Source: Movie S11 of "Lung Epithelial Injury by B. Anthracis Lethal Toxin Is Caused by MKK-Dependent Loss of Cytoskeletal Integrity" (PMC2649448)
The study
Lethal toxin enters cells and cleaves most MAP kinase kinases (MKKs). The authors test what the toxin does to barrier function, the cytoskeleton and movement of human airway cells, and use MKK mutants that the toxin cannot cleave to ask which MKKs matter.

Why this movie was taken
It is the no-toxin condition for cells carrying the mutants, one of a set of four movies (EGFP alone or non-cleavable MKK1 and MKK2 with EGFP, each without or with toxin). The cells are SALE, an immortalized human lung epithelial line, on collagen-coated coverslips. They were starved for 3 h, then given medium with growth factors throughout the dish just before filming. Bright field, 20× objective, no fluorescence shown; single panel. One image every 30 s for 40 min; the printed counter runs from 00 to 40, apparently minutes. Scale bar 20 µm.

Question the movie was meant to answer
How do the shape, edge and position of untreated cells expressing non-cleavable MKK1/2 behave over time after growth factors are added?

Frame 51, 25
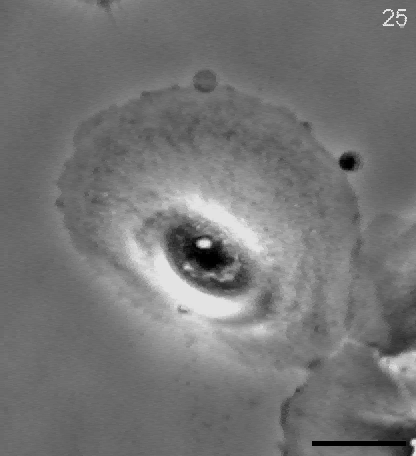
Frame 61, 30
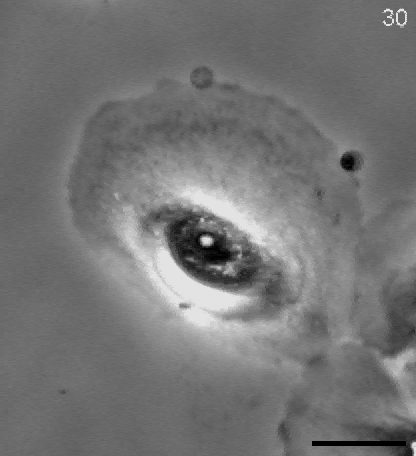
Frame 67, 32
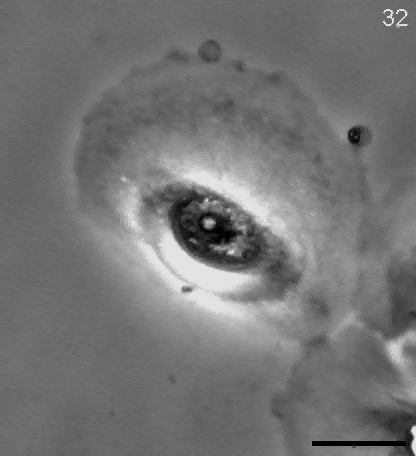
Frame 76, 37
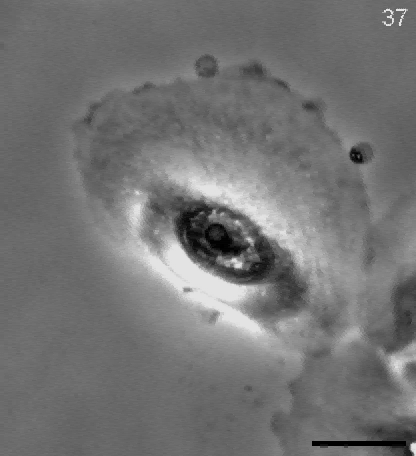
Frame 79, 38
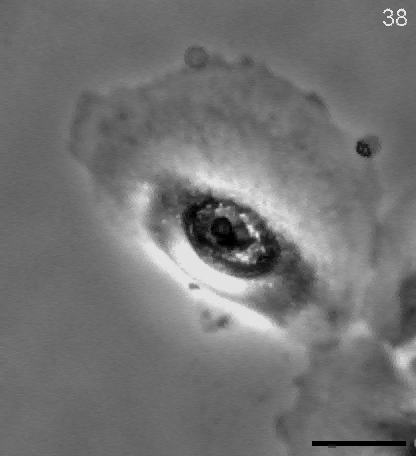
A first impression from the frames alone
Granular organelles seem to shift from the rear side to the front side of the cell body after the cell has polarized. From 00 to about 20 the bright granules form a crescent mainly on the rear side of the dark core. From about 25 they extend round the neighbour-side end, by 28-30 they appear on the front side, and by 37-40 the brightest form an arc on the front and neighbour sides while much of the rear side is dark. The notes say the inclusion and core keep their arrangement but do not follow the granules. Organelles moving toward the leading side is known in many migrating cells. Here it would come after rear retraction, making it a consequence of polarity rather than its cue. The granules' identity is unknown.

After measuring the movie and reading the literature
Granules appear at front after focus jump
In one crawling human lung cell, bright specks that seem to move to the front largely come into view there when the image's focus appears to jump between two frames, and they were not seen to travel across from the rear.

What cannot be tested comes first: with no z-stack or organelle marker, this movie cannot prove or exclude granule transport. My claim covers one cell.

The cell spreads evenly, then pulls in its lower-left margin, which becomes the rear. The first reader saw bright granules shift from a rear crescent to a front arc and suggested organelles moving forward after polarity was set. The late picture is as described: granule texture is front 546 / rear 4182 in frames 36-46 and 5302 / 1146 in 78-81.

Three results speak against movement to the front. First, the front already had granules: frames 1-3 score 3940 there, similar to frames 73-76 (3678), with specks visible. In between, a bright halo narrows the visible front of the body from 43 to 22 px before it reopens. Second, a large part of the reappearance takes one interval. Between frames 59 and 60 the front rises from 1484 to 2512. Simultaneously the front lamella and two of three neighbour-cell patches lose fine detail while the body gains it, each the largest of 80 one-frame changes. Neighbours do not share this cell's organelle traffic, so a focal shift is the simplest cause. Third, no granule streak crosses from rear to front in an angle-time plot; front streaks become clear together, and the main rear streak stays put until it fades.

Several results go the other way. One neighbour patch, left lamella and background show no clear step. Blurring frame 60 to the body sharpness of frame 59 reproduces only about 45% of the front change and does not single out the front, so halo withdrawal or real change must add to simple blur. Front texture also rises slowly before and after the step. The rear loss is seen in one measure and not in another. A polarizing cell in Movie S3 is inconclusive: a fixed window shows a rear-to-front shift; windows inside the body show no net change but a second-half rise. The other three movies opened do not test it.

The paper reports MTOC reorientation but no granule behaviour in the passages read, and Figure 5C is one still. Marker-based work shows Golgi reorientation; this movie adds no evidence for it. Verdict: a real image change, probably (0.78) mostly focus and halo visibility; some true redistribution is not excluded.

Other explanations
(a) True organelle transport to the front after polarization. For: final front/neighbour-side arc, slow rise outside the step, S3 fixed-window shift and second-half rise. Against: no crossing streaks, one-interval step, front granules at the start. As the main cause: 0.10.
(b) Turning or reshaping of the body. For: visible body axis 101 to 145 deg; early and late profiles align best after a 55 deg shift (r 0.68 vs -0.08); a lower clump shifts about 265 to 300 deg in frames 58-67. Against: bead-to-core direction stays near 290 deg until about frame 70; best shift across 59-60 and later is only 5 deg. As main cause: 0.08; as a minor contributor: 0.4.
(c) New or swelling vesicles at the front. Untestable without markers; coincidence with the step argues against: 0.04.
(d) Splice or display scaling. Background level stays 106-108; consecutive body correlation stays 0.87-0.96: under 0.01.

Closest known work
Nearest opened: PMC12058119 (passages): the Golgi reorients to the wound side of the nucleus, scored about 2 h after scratching in fixed, stained cells. Same: organelle facing the front. Different: identified marker, HT1080 cells, wound cue, longer time.
PMC7593626 (passages opened): Golgi and centrosome reorient to the leading edge in myoblasts, with markers.
PMC2649448 (source, passages opened): MTOC reorientation in these cells; no granule analysis.
PMC5943362 (passages opened): focal drift as a common problem in time-lapse; not this cell.
PMC10354229 (not opened): endolysosome positioning in phagocytes.
Left as new: nothing secure. An unmarked granule change in one cell, confounded by focus.

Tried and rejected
Threshold outline of the body: unusable mid-movie because of the halo. First bead-to-core measure: contaminated by the inclusion's dark ring, replaced. Whole-frame sharpness: does not flag 59-60, where body and lamella change in opposite directions. Consecutive body-pattern correlation: no dip at 59-60, so no support for the step. Blur control: reproduces only about 45% of the front step and not its front bias. My first reading of S3 as a clear absence, made by eye, is withdrawn after measuring it. Dark particle at the edge: changes look near frames 44-46 but may have rolled, not used as a focus marker. No known z-shift was available as a positive control.

